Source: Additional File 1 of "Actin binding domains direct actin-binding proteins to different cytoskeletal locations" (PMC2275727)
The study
The authors express GFP fusions of two actin cross-linking proteins, filamin and α-actinin, or of their actin-binding domains alone, in living Dictyostelium discoideum amoebae, and compare where each probe is found during movement, chemotaxis and macropinocytosis (uptake of extracellular fluid into large vesicles).

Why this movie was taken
It is the full-length filamin example in the macropinocytosis part of the study. A growing (vegetative), unpolarised cell expressing GFP-FLN (GFP fused to the N-terminus of filamin, actin 15 promoter) sits on a glass coverslip and is imaged by laser scanning confocal microscopy. The strain is probably AX2 wild type, but the caption does not say. There are two panels of the same field: left, a grey transmitted-light image (DIC according to the methods); right, GFP fluorescence, white on black, where brightness reports GFP-filamin. The panels are not labelled. The methods give 5–8 s between frames for live imaging in general; the exact interval here is not stated. There is no printed clock or scale bar.

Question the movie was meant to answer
Where is GFP-filamin in the cell over time during macropinocytosis?

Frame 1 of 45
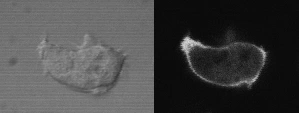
This Dictyostelium amoeba feeds on fluid: in growing cells, Ras and PIP3 patches in the plasma membrane recruit branched actin assembly around their edges, raising a cup that closes into a macropinosome and then sheds its actin coat. Filamin, a rod-like dimer with an actin-binding domain on each subunit, cross-links filaments into a springy network. The movie asks whether it joins the growing cup, its base, the internalised vesicle, or mainly the remaining cortex.

At the start, filamin lines nearly the whole cortex, while a dim pool fills the cytoplasm, probably unbound protein; the darker patches there are probably organelles or vesicles that exclude it. Filamin is most concentrated in a rough, spiky projection at one end of the cell, with smaller accumulations at corners on the opposite side. This suggests dense, cross-linked actin there, although folded membrane and greater thickness could add to the signal. The projection could be a ruffle or a retracting region; a single frame cannot tell which. A second projection, from the concave edge, is clear in transmitted light but has only faint, diffuse filamin, so it either contains little filamin or lies mostly outside the confocal plane. No filamin-ringed vesicle or open cup is evident yet.

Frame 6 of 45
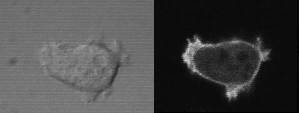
The cell is now ruffling at several sites at once, as expected of an unpolarised feeding amoeba, and filamin goes out into the ruffles rather than staying behind in the cortex. From the lower, convex margin a new projection appears abruptly and is packed with filamin to its tip within about a frame; the corner opposite the original ruffle then sprouts spiky extensions. Probably each marks fresh actin assembly, with filamin binding the new filaments quickly from the dim cytoplasmic pool.

The original accumulation spreads along its end of the cell and puts out new spikes, which favours an active ruffle over simple retraction. Yet its outer edge barely advances while the cell body draws back slightly, so contraction may also contribute.

The faint projection on the concave side subsides, and the hollow there fills out. No cup has visibly closed, and the round dark areas in the cytoplasm lack filamin rings.

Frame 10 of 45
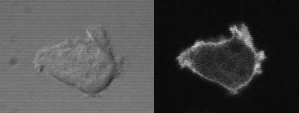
The cell opens a new ruffle on its upper margin while the lower one collapses, so the sites of dense, filamin-rich actin are short-lived and keep moving. The new ruffle starts as a small filamin-packed bump on cortex that had been only slightly brighter than its neighbours. Within a frame or two it rises and splits into two lobes, then spreads along the shoulder as a broad sheet. Filamin is there from the first visible bump, so it joins during growth, probably by binding new filaments.

The two lobes, with a dimmer notch between them and paired ridges in transmitted light, could be the walls of an opening cup cut side-on. Two folded ruffles would look similar, and no closure is visible.

The lower ruffle shrinks to a small point with thin cortical filamin, suggesting that its network disassembles and releases the cross-linker. The far right corner adds a second cluster, while the original ruffle narrows to a tip. No filamin-ringed vesicle appears inside.

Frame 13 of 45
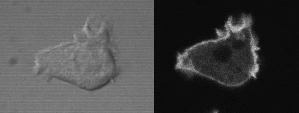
The upper ruffle now opens into a recognisable macropinocytic cup, and filamin lines both its walls and its base. The broad sheet hollows from its outer edge over about three frames: a shallow V deepens into a U with two rising walls, while transmitted light shows a rounded crater. This supports the cup reading of the earlier two lobes. The continuous filamin band across the base suggests that cross-linked actin supports the whole cup, not just its advancing rim. The mouth is still open in this plane, so no fluid has been sealed in yet.

Dim, granular filamin remains just under the base, perhaps network being dismantled or a sloping part of the cup wall. A small filamin-rich ruffle rises beside the cup, while the sheet along the shoulder thins and the old lower point smooths away.

A round, filamin-excluding area deep in the cytoplasm becomes distinct. Lacking a filamin rim and unconnected to the cup, it is probably the nucleus or a vacuole coming into focus or enlarging, not a newly formed macropinosome.

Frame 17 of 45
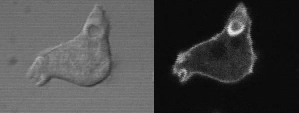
The cup now closes, or very nearly closes, around a gulp of medium, and filamin stays on it as a coat. The walls first rise around a still-open mouth, then their upper parts draw together over the cavity into a tapering cone. By the end filamin forms a ring, matched by a round vesicle in transmitted light. The membrane fusion that would seal it cannot be resolved, and a connection outside this plane remains possible.

The coat is uneven: filamin brightens into a thick crescent at the base while the side toward the tip stays thin. Cross-linked actin probably accumulates or compacts there as the cup narrows, perhaps bracing the base or helping push the vesicle inward. The haze within the ring is probably cup wall above or below the plane.

The small neighbouring ruffle flattens into the cortex, and filamin clusters on the right margin thin. At the opposite end, the original ruffle sprouts new lobes, one with a small filamin-lined hollow that could be another cup or a fold.

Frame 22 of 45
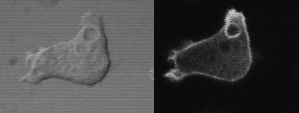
The cell has now taken in the vesicle, as far as this plane shows, and is starting to strip its filamin coat. Within a frame the ring becomes complete around a dark lumen, and it stays complete, which strengthens the case for closure. The coat then dims steadily: at the base, filamin above the cytoplasmic level falls by about 40% over five frames, and the thick crescent evens out into a thinner band. The ring is still clear and continuous, strongest at the base and along the side next to the plasma membrane. Bleaching alone cannot explain the loss, because filamin brightens nearby at the same time. More likely the actin around the vesicle is disassembling and releasing its cross-linker. The vesicle keeps roughly its size and stays near the plasma membrane. The large, deep filamin-excluding area fades from view, by a change of focus or of the compartment itself, while a smaller one just beneath the vesicle remains.

Filamin instead builds up at the tip of the cone above the vesicle, which shortens, blunts and briefly splits into two lobes. This is probably new ruffling where the cup closed, or the collapsing remains of its walls.

At the opposite end, the small hollow blurs and becomes a filamin-packed spike, leaving no vesicle, so it was probably a fold or an abortive cup. The right cortex smooths and thins.

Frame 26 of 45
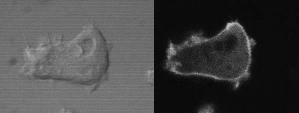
The macropinosome now loses the rest of its filamin coat and sinks into the cell as a bare vesicle. The ring, still continuous at first, breaks into arcs over about three frames; filamin lasts longest at the base and is down to a few fragments before disappearing. The lumen stays sharply dark through most of this, and transmitted light still shows a vesicle at the end, so the coat goes while the vesicle persists. Its actin is probably disassembling, freeing filamin. Only in the last frame does the lumen blur, suggesting a slight shift out of focus as the vesicle moves.

The vesicle now lies against a smaller filamin-excluding compartment that was already beneath the cup before it closed. In transmitted light their outlines run together, but fusion cannot be judged.

The cone above sinks back with the vesicle, its filamin shrinking to a small cap, which favours collapsing cup walls over new ruffling. Meanwhile filamin-rich ruffles grow along the upper margin near the original ruffle, and small projections sprout from the previously smooth right side, so the cortex keeps its filamin as the vesicle loses it.

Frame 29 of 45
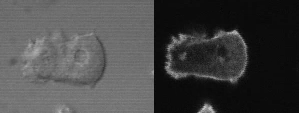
The macropinosome stays bare and settles deeper in the cytoplasm, so its loss of filamin was not just a passing shift in focus. Its lumen blurs, then returns as a dark area beside the older filamin-excluding one, and ends as a compact, round vesicle in transmitted light. It looks smaller, through fluid loss or a different optical section. A faint filamin patch appears beside its inner face only in the last frame; this could be a remnant, new actin or unrelated cortex.

At the cup's former site the cone flattens into the shoulder, leaving a filamin-rich corner, while a small filamin-packed ruffle rises next to it and then spreads and dims. The right-hand projections are largely resorbed.

The opposite end broadens into a blunt, ruffled front lined with filamin. Just inside, a filamin spot condenses, brightens and starts to fade. With no dark lumen, it is probably a ruffle or fold on the upper or lower surface, though a tiny vesicle is possible.

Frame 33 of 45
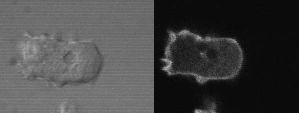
The macropinosome stays bare and travels further toward the cell centre, as it recedes from the right margin even though that margin itself draws back. It is still a dark lumen matched by a round outline in transmitted light. The filamin patch beside its inner face tightens to a spot, almost vanishes, then returns as a short streak. It never wraps around the lumen, so there is no recoating; a small actin patch, or a nearby vesicle or membrane fold drifting through focus, is likelier. A second, smaller dark area nearby leaves it uncertain which is the older compartment.

At the cup's former site the filamin-rich corner dissolves, and the right end rounds into smooth, thin cortex, probably as its cross-linked actin is dismantled.

Filamin now gathers elsewhere: a new projection rises from the lower margin, filled with filamin from its first clear appearance, then broadens. At the opposite end, the inner spot fades without leaving a vesicle, the upper shoulder swells, and the lower corner forms a two-pronged notch, perhaps a tiny cup or just paired spikes.

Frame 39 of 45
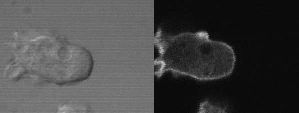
The cell now forms a second, smaller macropinosome, so the two-pronged notch was a real cup. Filamin lines both prongs and thickens at the base as they lengthen. The prongs then pinch together part-way down, enclosing a small filamin-coated lumen at the base while their outer ends stay apart. A rounder, thinner ring next appears just inside the cortex, and by the last frame only a faint trace remains. The vesicle thus sheds its filamin within about two frames, perhaps because there is less actin to dismantle, though drift out of focus could contribute. Sealing itself is not resolved.

The outer prongs do not collapse but widen, filamin-rich, into another cup. This resembles the basal closure described in this species, in which a vesicle pinches off near the cup base and leaves much of the PIP3 patch at the surface to make further macropinosomes (PMC7614961); no PIP3 is labelled here.

The first macropinosome stays bare and round, now nearer the upper margin; the filamin streak beside it has vanished. Above it, filamin condenses into a dense ruffle while the neighbouring cortex and lower projection thin. The ruffled end advances as the smooth opposite end, with thinner cortical filamin, retracts, so the cell is becoming more polarised.

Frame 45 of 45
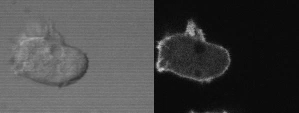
The cell takes in what looks like a third macropinosome, from the cup left at the ruffled end, and again strips its filamin soon afterwards. The fluorescence panel crops the cup's outer side at first, but transmitted light shows its walls drawn into a tapering, elongated loop beyond that edge; the moment of closure cannot be timed. The cup becomes a bright ring, whose inner side dims over about three frames and thins to a faint arc, while filamin persists in the adjacent cortical corner. This again suggests local actin disassembly rather than bleaching, though drift out of focus could contribute. No cup walls remain outside this vesicle, so this closure was probably at the lip.

The dense upper ruffle grows into a tall, filamin-filled projection that splits into two lobes, perhaps another cup. The broad filamin patch at the ruffled end meanwhile narrows to cortex as that end draws back, so its advance was not sustained, although its cortex stays richer in filamin than the smooth opposite end.

The first macropinosome stays bare. Across the movie, filamin accompanies ruffles, cup walls and bases and newly enclosed vesicles, then leaves as they move inward.

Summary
This growing amoeba drinks medium by raising actin-rich cups from its cortex. Filamin, which cross-links actin filaments, probably binds from the cytoplasmic pool as the network assembles and is released as it is dismantled; actin itself is not labelled. Short-lived, filamin-rich ruffles appear at several sites from frames 1–10. One becomes a cup, open and lined at walls and base by frame 13. Its walls converge into a coated ring by frame 17. The vesicle keeps a thinner but complete coat at frame 22, loses it by about frame 26, and stays bare while moving inward through frame 45. At the 5–8 s spacing given for the study generally, open cup to bare vesicle takes roughly 65–105 s. A smaller cup at the opposite end pinches off a vesicle near its base, and this loses its coat by frame 39. The walls left outside enclose a probable third vesicle, whose coat is fading by frame 45. The ruffled end briefly advances and then draws back, though its cortex stays richer in filamin than the smooth opposite end.

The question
GFP-filamin lines the cortex throughout and concentrates in ruffles and in the walls and base of macropinocytic cups (frames 10–17). It surrounds the newly enclosed vesicle (frames 17–22), then leaves as the vesicle moves inward (frames 22–26); the vesicle stays bare afterwards (frames 26–45). Filamin persisting or brightening elsewhere in the cortex argues against bleaching as the sole cause. The movie answers the localisation question clearly for the first event and only partly for the two smaller ones, where focus drift or cropping interferes. It covers one cell in one plane, cannot time membrane sealing, and does not show whether filamin is required.

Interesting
1. The first coat thickens at the base during closure, then evens out, and its last fragments are at the base (frames 17–26). The base may hold denser actin or disassemble later, perhaps helping to push the vesicle inward. I am fairly confident of the early asymmetry, less so of the late one because the cone overlaps the opposite side, and the function is a guess. Fast volumetric imaging of filamin with an actin probe, with photobleaching recovery at base and side, would test this.

2. The smallest vesicle, the second, loses its coat within about two frames, the intermediate third fades over about three, and the largest, the first, takes about eight to nine. Coat lifetime may scale with vesicle size or actin content. Confidence is low, with three events, possible focus drift and a movie that ends before the third coat is gone. Measuring coat lifetime against diameter in three dimensions across many cells would test this.

3. The second vesicle pinches off part-way down its cup, and the walls left outside go on to enclose a probable third vesicle (frames 36–45). This resembles basal closure, known from light-sheet imaging of this species, which leaves much of the PIP3 patch at the surface for further macropinosomes (PMC7614961). I am moderately sure of the reused cup; that a PIP3 patch persists here is a guess. Co-imaging a PIP3 reporter with filamin in three dimensions, then inhibiting PI3-kinase between the two closures, would test it.

